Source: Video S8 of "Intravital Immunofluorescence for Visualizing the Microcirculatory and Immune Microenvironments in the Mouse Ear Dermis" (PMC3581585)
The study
The authors surgically expose the dorsal ear dermis of living, anaesthetised mice, label it with antibodies, and film cells, vessels and matrix by wide-field fluorescence stereomicroscopy (no optical sectioning).

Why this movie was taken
It is part of a test of whether antibody-labelled CCL21, a chemokine, still acts on leukocytes. Part of the dermis was pre-incubated with a low dose of recombinant CCL21 (1 ng/ml in the caption and methods, 1 µg/ml elsewhere); the tissue also has its own CCL21 deposits at a lymphatic collector. Leukocytes were stimulated with anaphylatoxins (cobra venom factor-activated serum). The matching figure lists bone marrow-derived EGFP leukocytes, CCL21 (Alexa 488) and collagen IV (Alexa 647). The frames show cyan and green; the caption does not say which marker each is. Cyan may be the EGFP cells and green CCL21, but this is unsure. The edge of the treated zone is not marked. Single panel; printed clock 2:52:55 to 5:26:27 (h:min:s), 72 frames, on average about 2.2 min apart; clock zero not stated. No scale bar.

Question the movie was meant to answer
Do leukocytes move in any preferred direction relative to the tissue's own CCL21 deposits and the topically treated zone?

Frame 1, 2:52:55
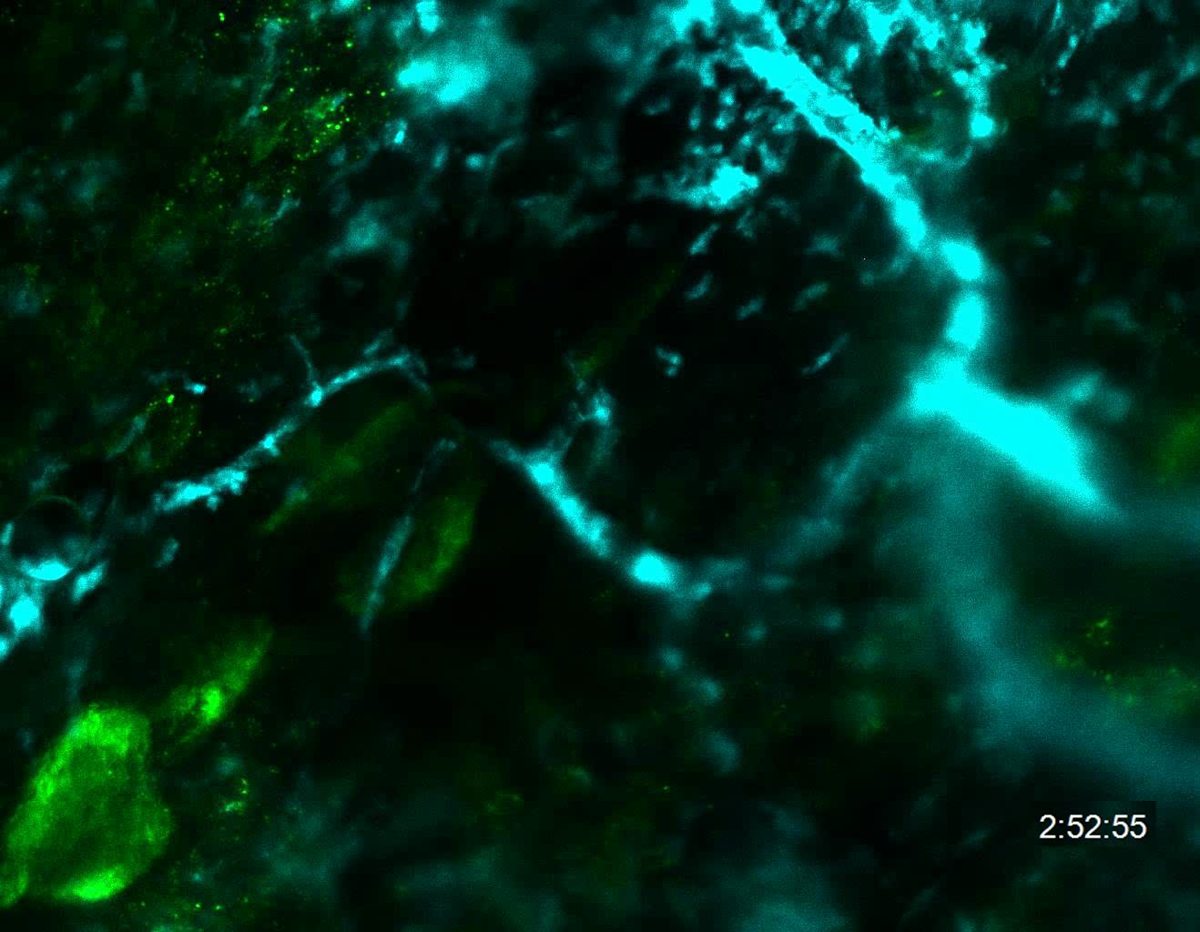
In this living ear dermis, blood microvessels deliver leukocytes, which can cross the wall into the matrix, while lymphatic collectors drain the tissue. Lymphatic endothelium makes CCL21, which binds matrix glycosaminoglycans and, in other work, guides CCR7-bearing dendritic cells and T cells. Anaphylatoxins such as C5a instead activate mainly neutrophils and monocytes, many of which respond little to CCL21. The experiment asks whether stimulated leukocytes favour the tissue's own CCL21, the treated zone, or neither.

At this point, nearly three hours on the clock, leukocytes are probably crowded in and along a branching microvessel. The presumed EGFP signal fills its trunk in dense, broken segments, merges into a saturated mass at the branch point and continues as patches along finer branches. Individual cells cannot be resolved there, and the haze around a deeper branch is out-of-focus light. Beside the trunk, small, separate, elongated bodies lie in the interstitium, probably leukocytes that have already left the blood. The presumed CCL21 label marks a sac-like body and tapered segments in line with it, plausibly the lymphatic collector, plus scattered puncta that could be matrix-bound chemokine or antibody aggregates. Leukocytes are not obviously gathered around the sac, but one frame cannot reveal direction of travel.

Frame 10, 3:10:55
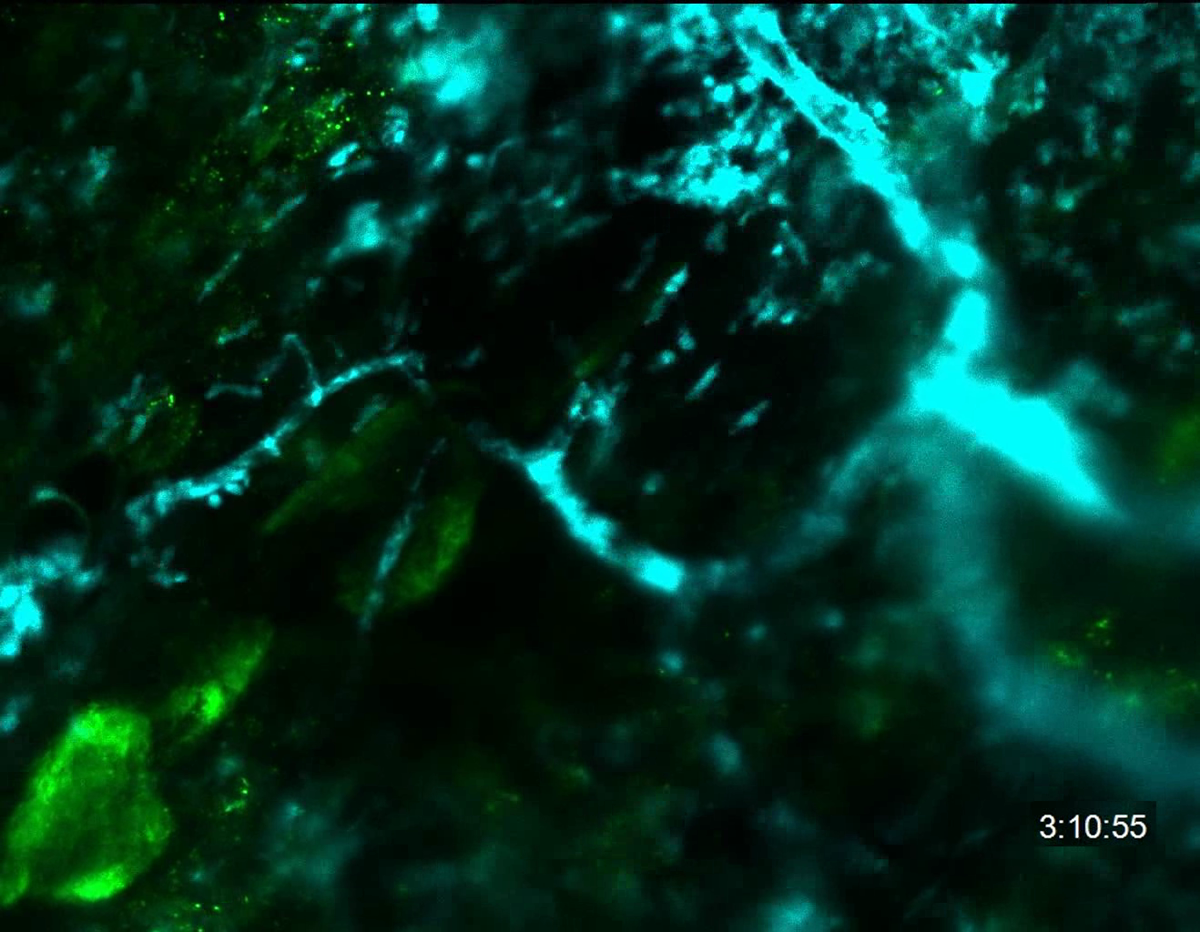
Leukocytes are actively crawling through the dermal matrix between the trunk and the finer branch. Over these 18 minutes the small elongated bodies there shift, disappear and are replaced between frames. By 3:10:55 more stand out in this gap, and several share one slanting axis, probably because collagen bundles guide them, although a chemical gradient could also align them. One body late in the interval plausibly moves away from the trunk toward the finer branch, roughly the sac's side, but the sampling is too sparse to identify most cells or claim a bias.

The crowd beside the trunk keeps reshaping and now shows more distinct cells, while the trunk and branch-point mass stay packed. Some could be leaving the vessel, as anaphylatoxin activation would favour, but no wall crossing is resolved, and cells rising into focus would look similar.

The presumed CCL21 sac and puncta stay put, as expected of bound deposits. This contrast strengthens the tentative marker assignment. Leukocytes still show no clear accumulation at the sac.

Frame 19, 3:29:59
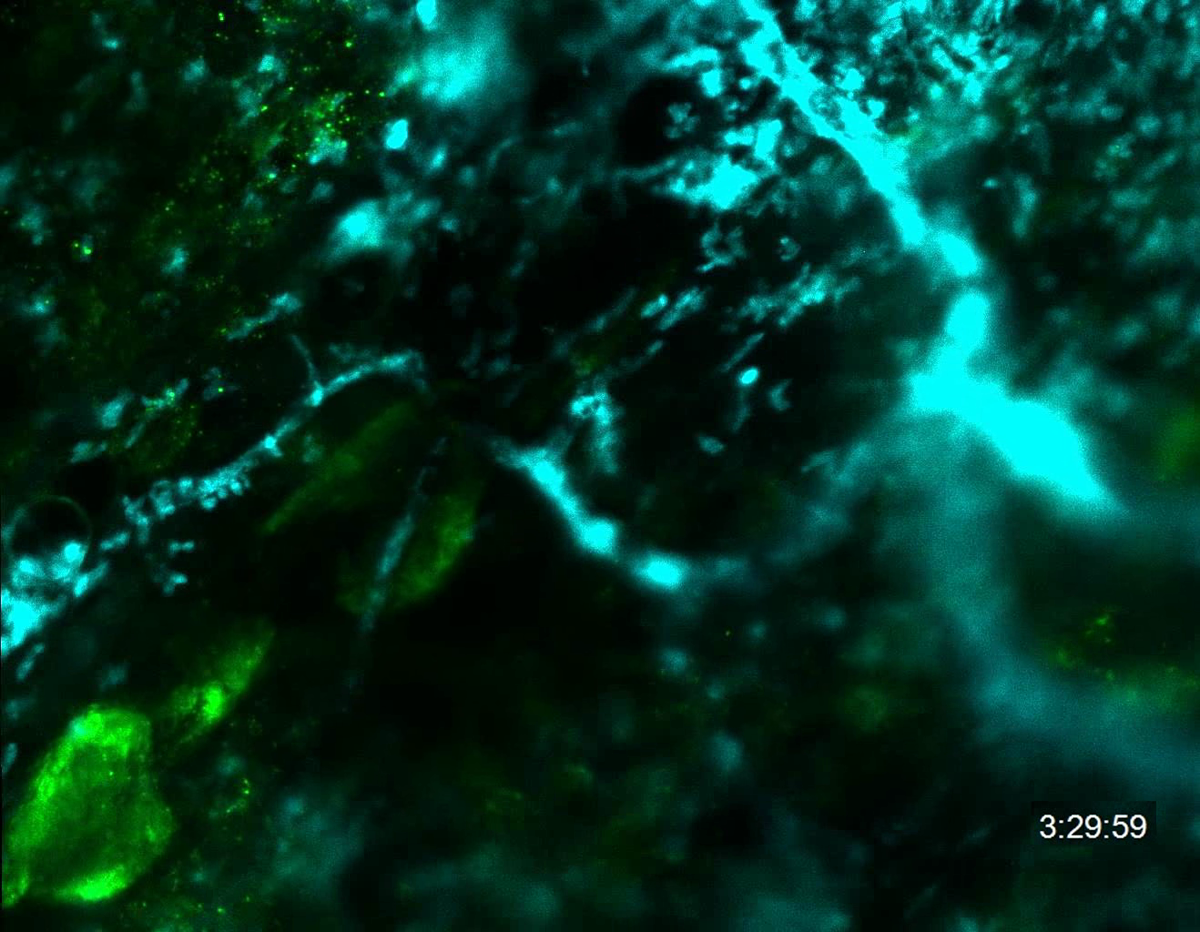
Leukocytes keep crawling and changing shape in the matrix between the trunk and the finer branch, without a convincing common heading. Most bodies there rearrange within minutes, yet one barely shifts from 3:20:55 to 3:24:55, so the cells probably alternate between pausing and moving. By 3:29:59 a compact, rounded cell lies among elongated ones, and a loose group nearer the trunk is strung along the same slanting axis as before. That persistence favours guidance by matrix fibres, which would set an axis but not which way along it a cell travels.

Inside the finer branch, the dense leukocyte signal breaks into separate clumps, suggesting that packed cells shift within the vessel. More leukocytes also appear where this branch's far end approaches the sac, and a small spot now overlaps the sac's upper border. This could be early approach to CCL21, but those cells may simply follow the vessel or lie at another depth. The presumed CCL21 deposits remain fixed, with no broad gathering around them.

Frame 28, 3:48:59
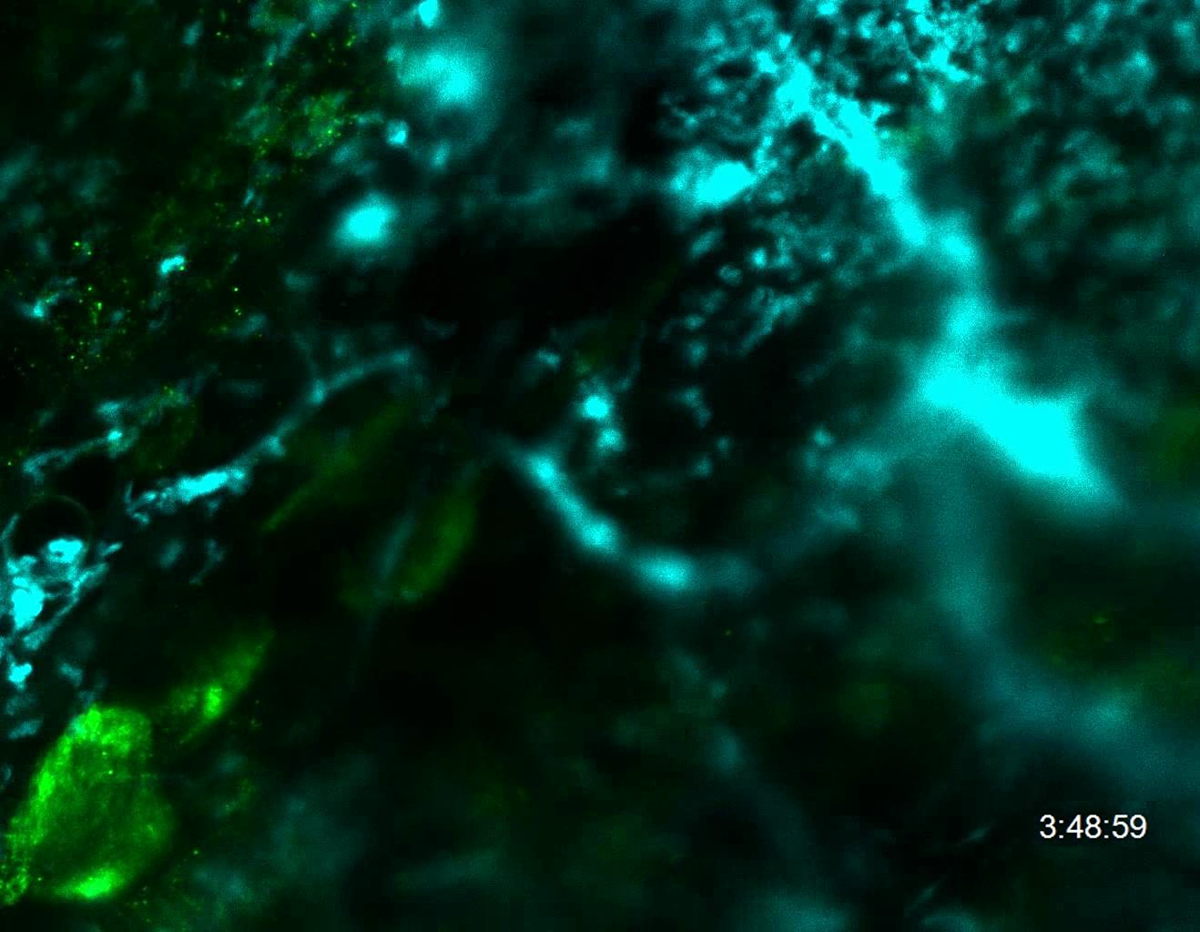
Leukocytes keep redistributing through the matrix rather than migrating together. Beside the trunk, many small, often rounded cells stand out at 3:48:59, while the middle of the gap shows fewer. Elongated cells there still shared the slanting axis at about 3:43 and were mostly gone by 3:48:59. Activated leukocytes cycle between stretched crawling and compact pausing by remodelling actin, which could explain this mix. Newly emigrated cells could also fill the zone near the trunk, but no wall crossing is visible.

The focal plane shifts between 3:29:59 and 3:35:06, blurring the tissue in one step. The finer branch loses its beading at that step, so its thinner look is not evidence that cells left it, and part of the emptier gap may have the same cause. The fainter spot on the sac's border cannot be read either way.

The large presumed CCL21 deposits stay fixed, without a leukocyte cuff. From about 3:45, however, one granule of that label shifts among the scattered puncta on the far side of the finer vessel. Not all label is therefore bound to matrix; a phagocyte may be carrying some.

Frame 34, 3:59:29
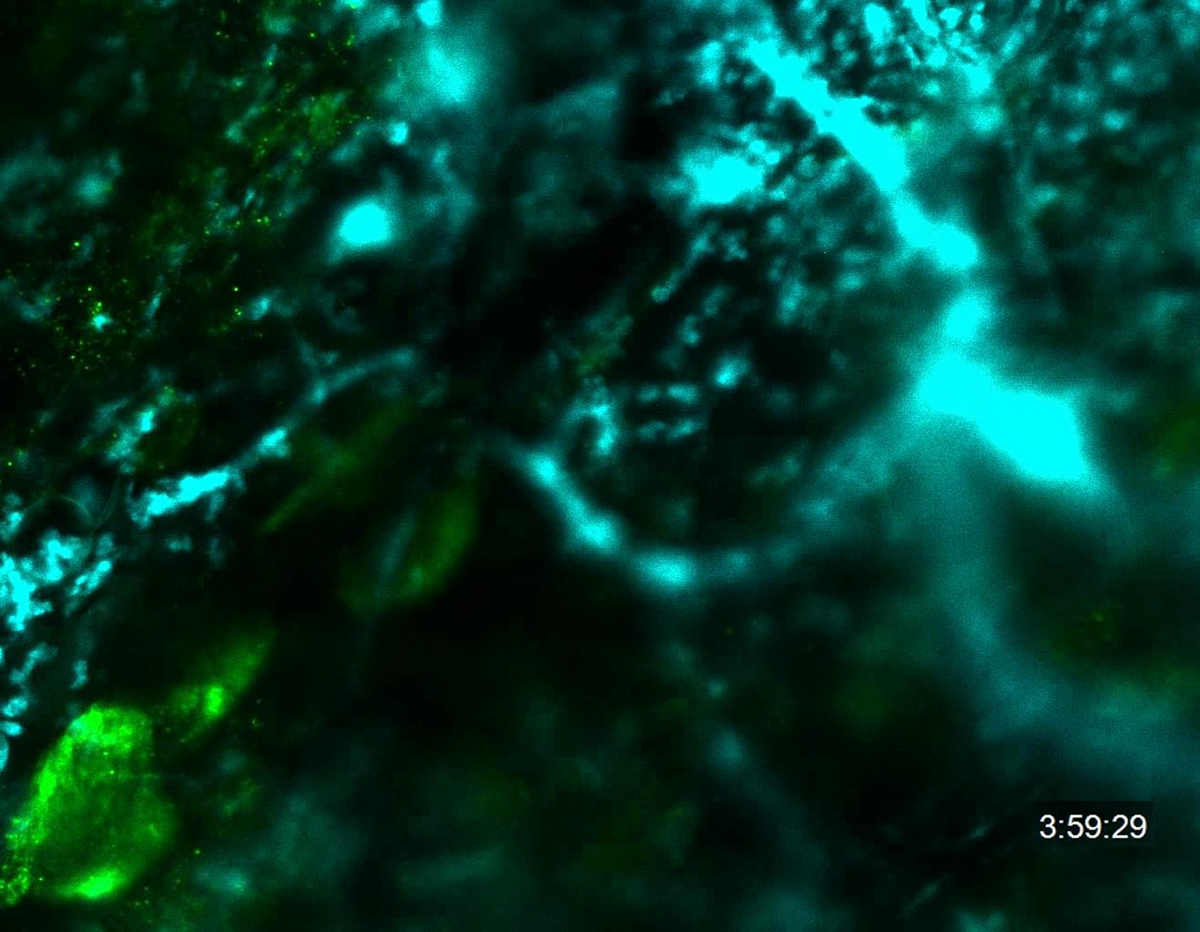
Leukocytes are spreading back into the middle of the gap between the trunk and the finer branch, which had emptied by 3:48:59. The crowd beside the trunk extends progressively into it: elongated cells line up on the familiar slanting axis between about 3:54 and 3:58, and by 3:59:29 separate cells, some compact, reach the inner side of the finer branch's curve. This supports net dispersal away from the trunk, probably along collagen, though cells rising into focus could add to it. Random spreading from a crowded source would look the same, so it need not be chemotaxis.

The trunk's upper stretch looks fuller, and a faint signal now links the finer branch to the branch point, so leukocytes may be accumulating or redistributing inside; a focus shift is possible.

Near the sac, the neighbouring cluster loosens and changes shape, with a few cells close to the sac's upper end but no cuff. Dispersing leukocytes therefore still show no clear preference for the presumed CCL21 deposits.

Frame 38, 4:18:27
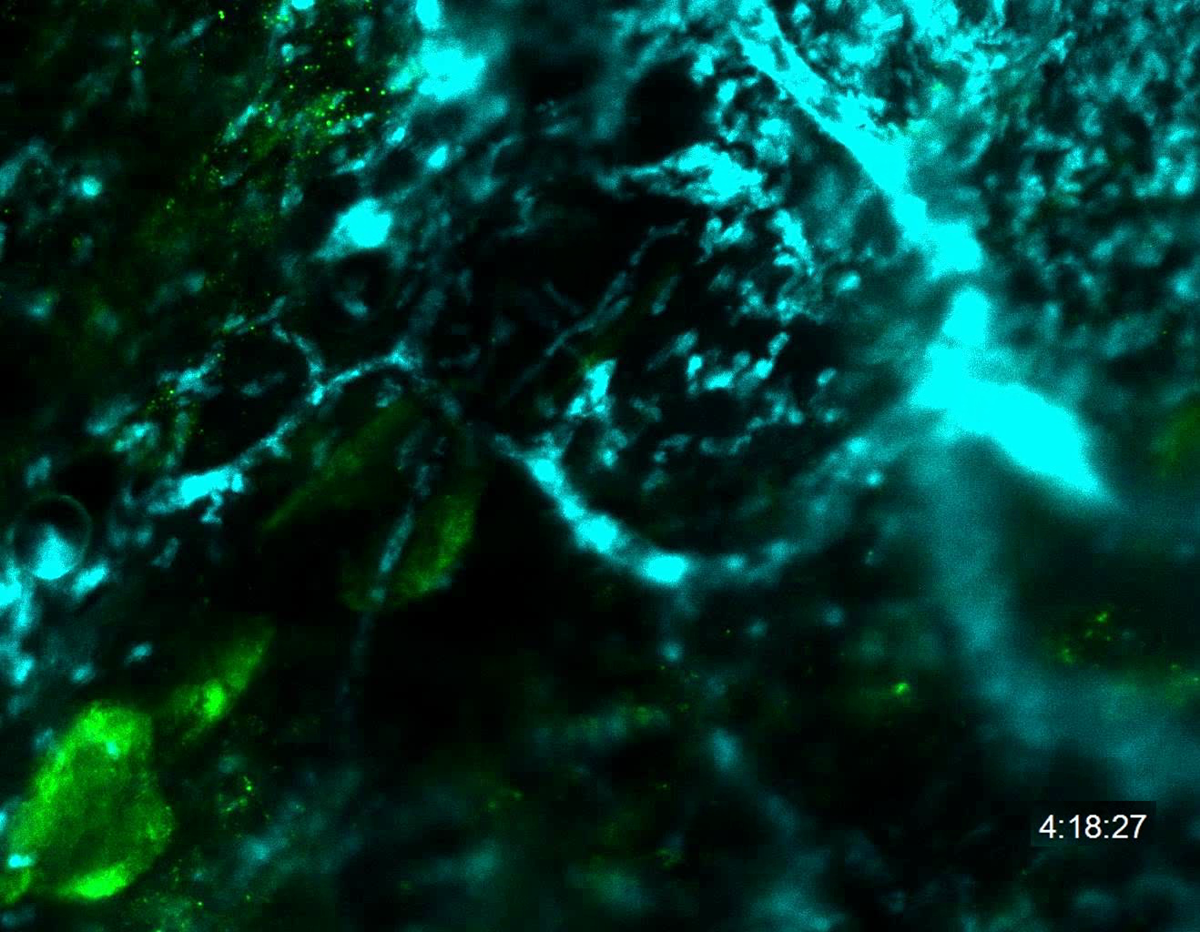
Leukocytes now occupy the matrix on both sides of the trunk, which fits local spreading better than migration toward the sac. Up to 4:05:53, cells in the gap kept changing position and shape, and small bodies appeared along the faint link between the finer branch and the branch point. By 4:18:27 that link contains several distinct spots, probably individual leukocytes in or along the vessel. Cells in the gap are crisp and irregular, many elongated, as expected of active crawling.

The tissue comes into sharper focus across the 12-minute gap before the last frame, so the apparent surge in cells, including those beyond the trunk, cannot be read as fresh emigration. Thin, beaded tubes also emerge near the tapered CCL21 segments, probably capillaries carrying or lined by labelled cells.

At the sac, small leukocyte-like spots overlap its upper part and outer edge while the neighbouring cluster rearranges. They may be contacting CCL21 or merely lie above or below it; there is still no cuff.

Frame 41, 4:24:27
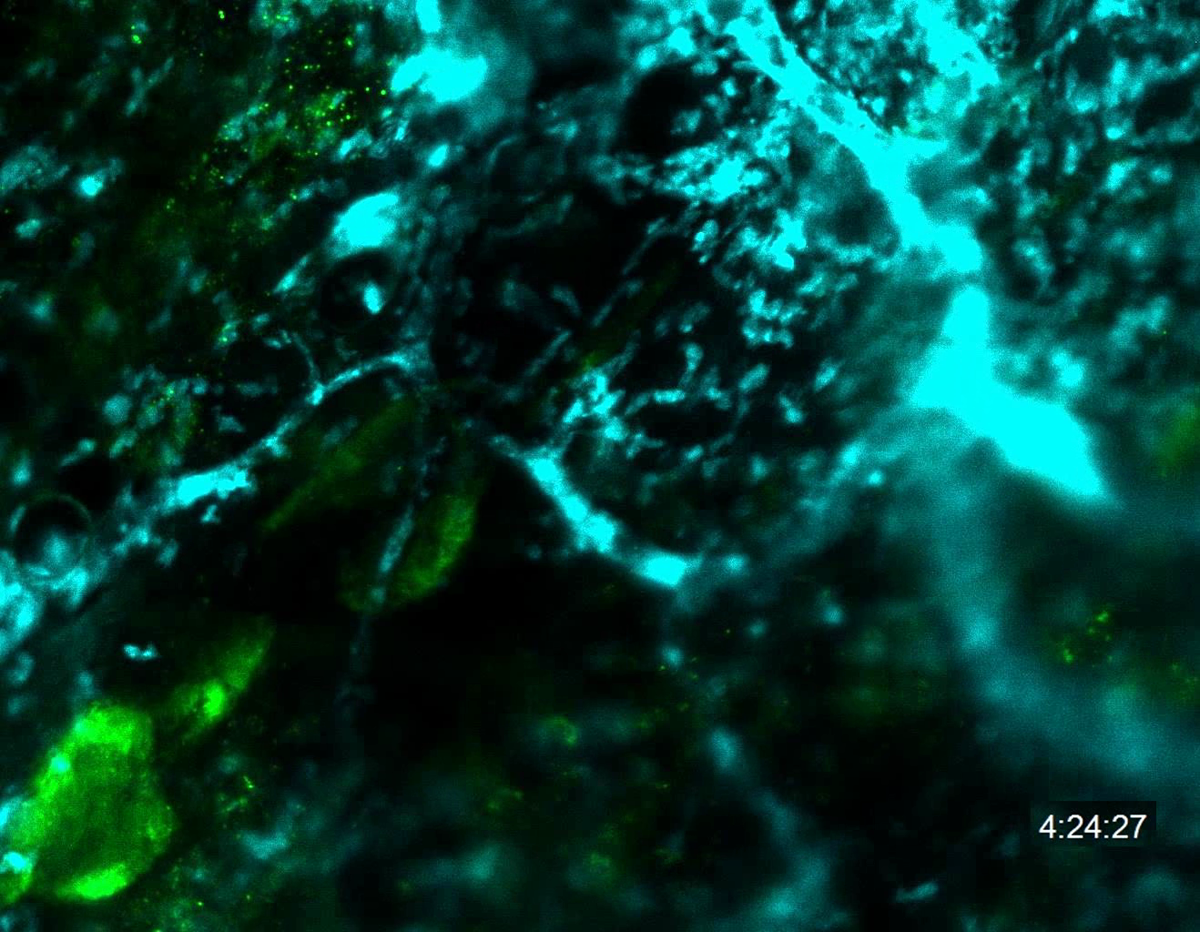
Leukocytes on both sides of the trunk keep reshaping and shifting locally, still without a common heading. Focus now holds steadier, so the changes between frames about two minutes apart are more likely real movement: in the gap, elongated cells form short strings, then by 4:24:27 lie more scattered and irregular, as expected of cells repeatedly remodelling their actin. The cells beyond the trunk persist, so they were not a one-frame focus effect, though when they arrived remains unknown.

At 4:24:27, bright bulges appear on the trunk's outer side and beside the branch point. These could be cells emigrating or clustering against the wall, but they are seen in only one frame and no crossing is resolved.

Near the presumed CCL21 sac, one small, probable leukocyte changes shape but makes almost no net progress over six minutes. The neighbouring cluster becomes a band continuing the finer vessel's line, suggesting guidance by, or confinement in, that vessel rather than attraction to the sac, which still lacks a cuff.

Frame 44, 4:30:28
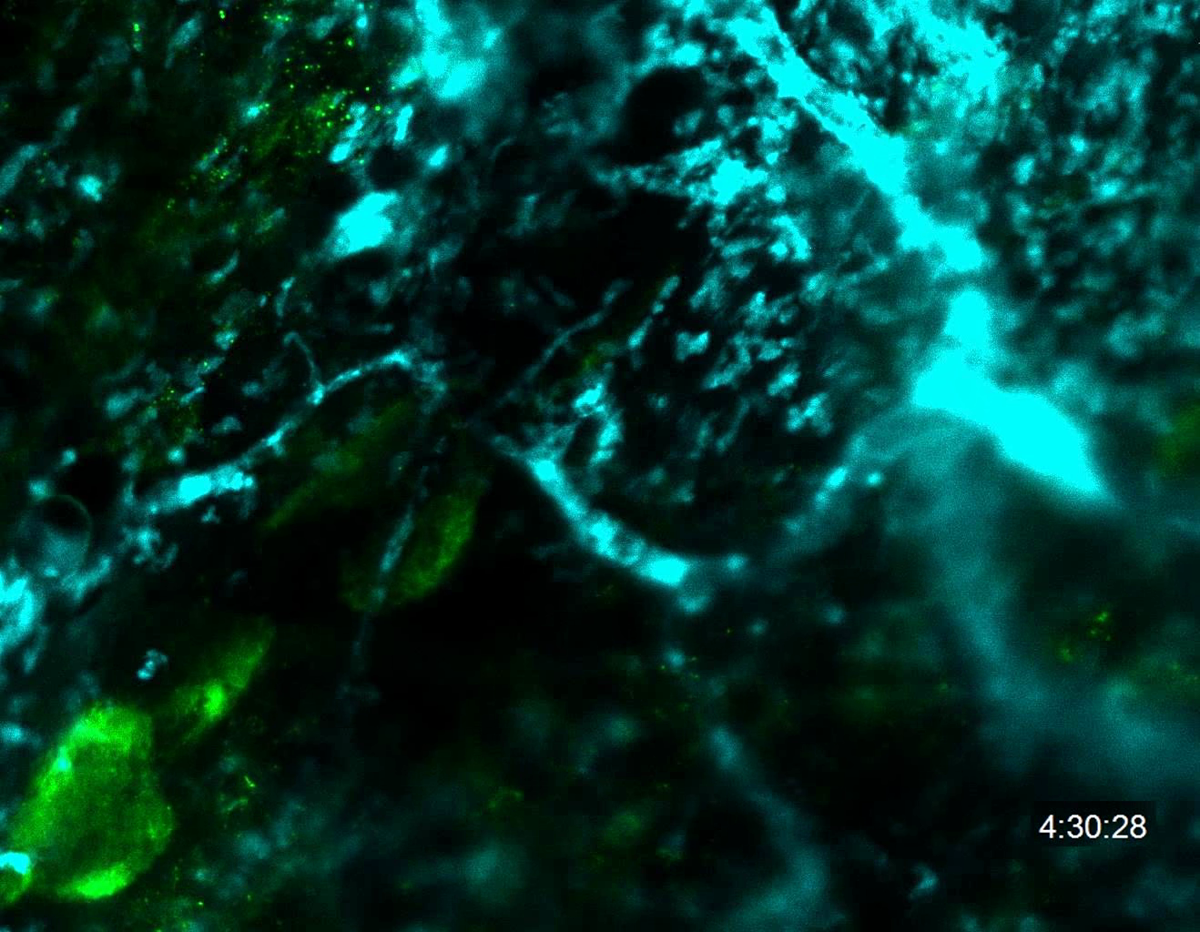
Leukocytes are changing shape faster than they travel. One isolated cell, well away from the crowd below the branch point, goes from elongated to compact by 4:28:27 and irregular again by 4:30:28, almost in place. A rounded cell in the gap also seems to spread where it sat, and many neighbours again lie along the slanting axis. Repeated actin protrusion and retraction without stable polarity could explain this, as could cells probing matrix under uniform anaphylatoxin stimulation.

The bulge beside the branch point lasted through 4:28:27 before fading, so it was not confined to one frame; cells may have gathered there and dispersed, though depth is unresolved. In the link to the finer branch, most spots rearrange while one stays put, perhaps an adherent cell among mobile ones.

Near the presumed CCL21 sac, the solitary cell still changes shape with little net movement, and overlapping spots do not build into a cuff. Proximity to these deposits is therefore not producing visible recruitment.

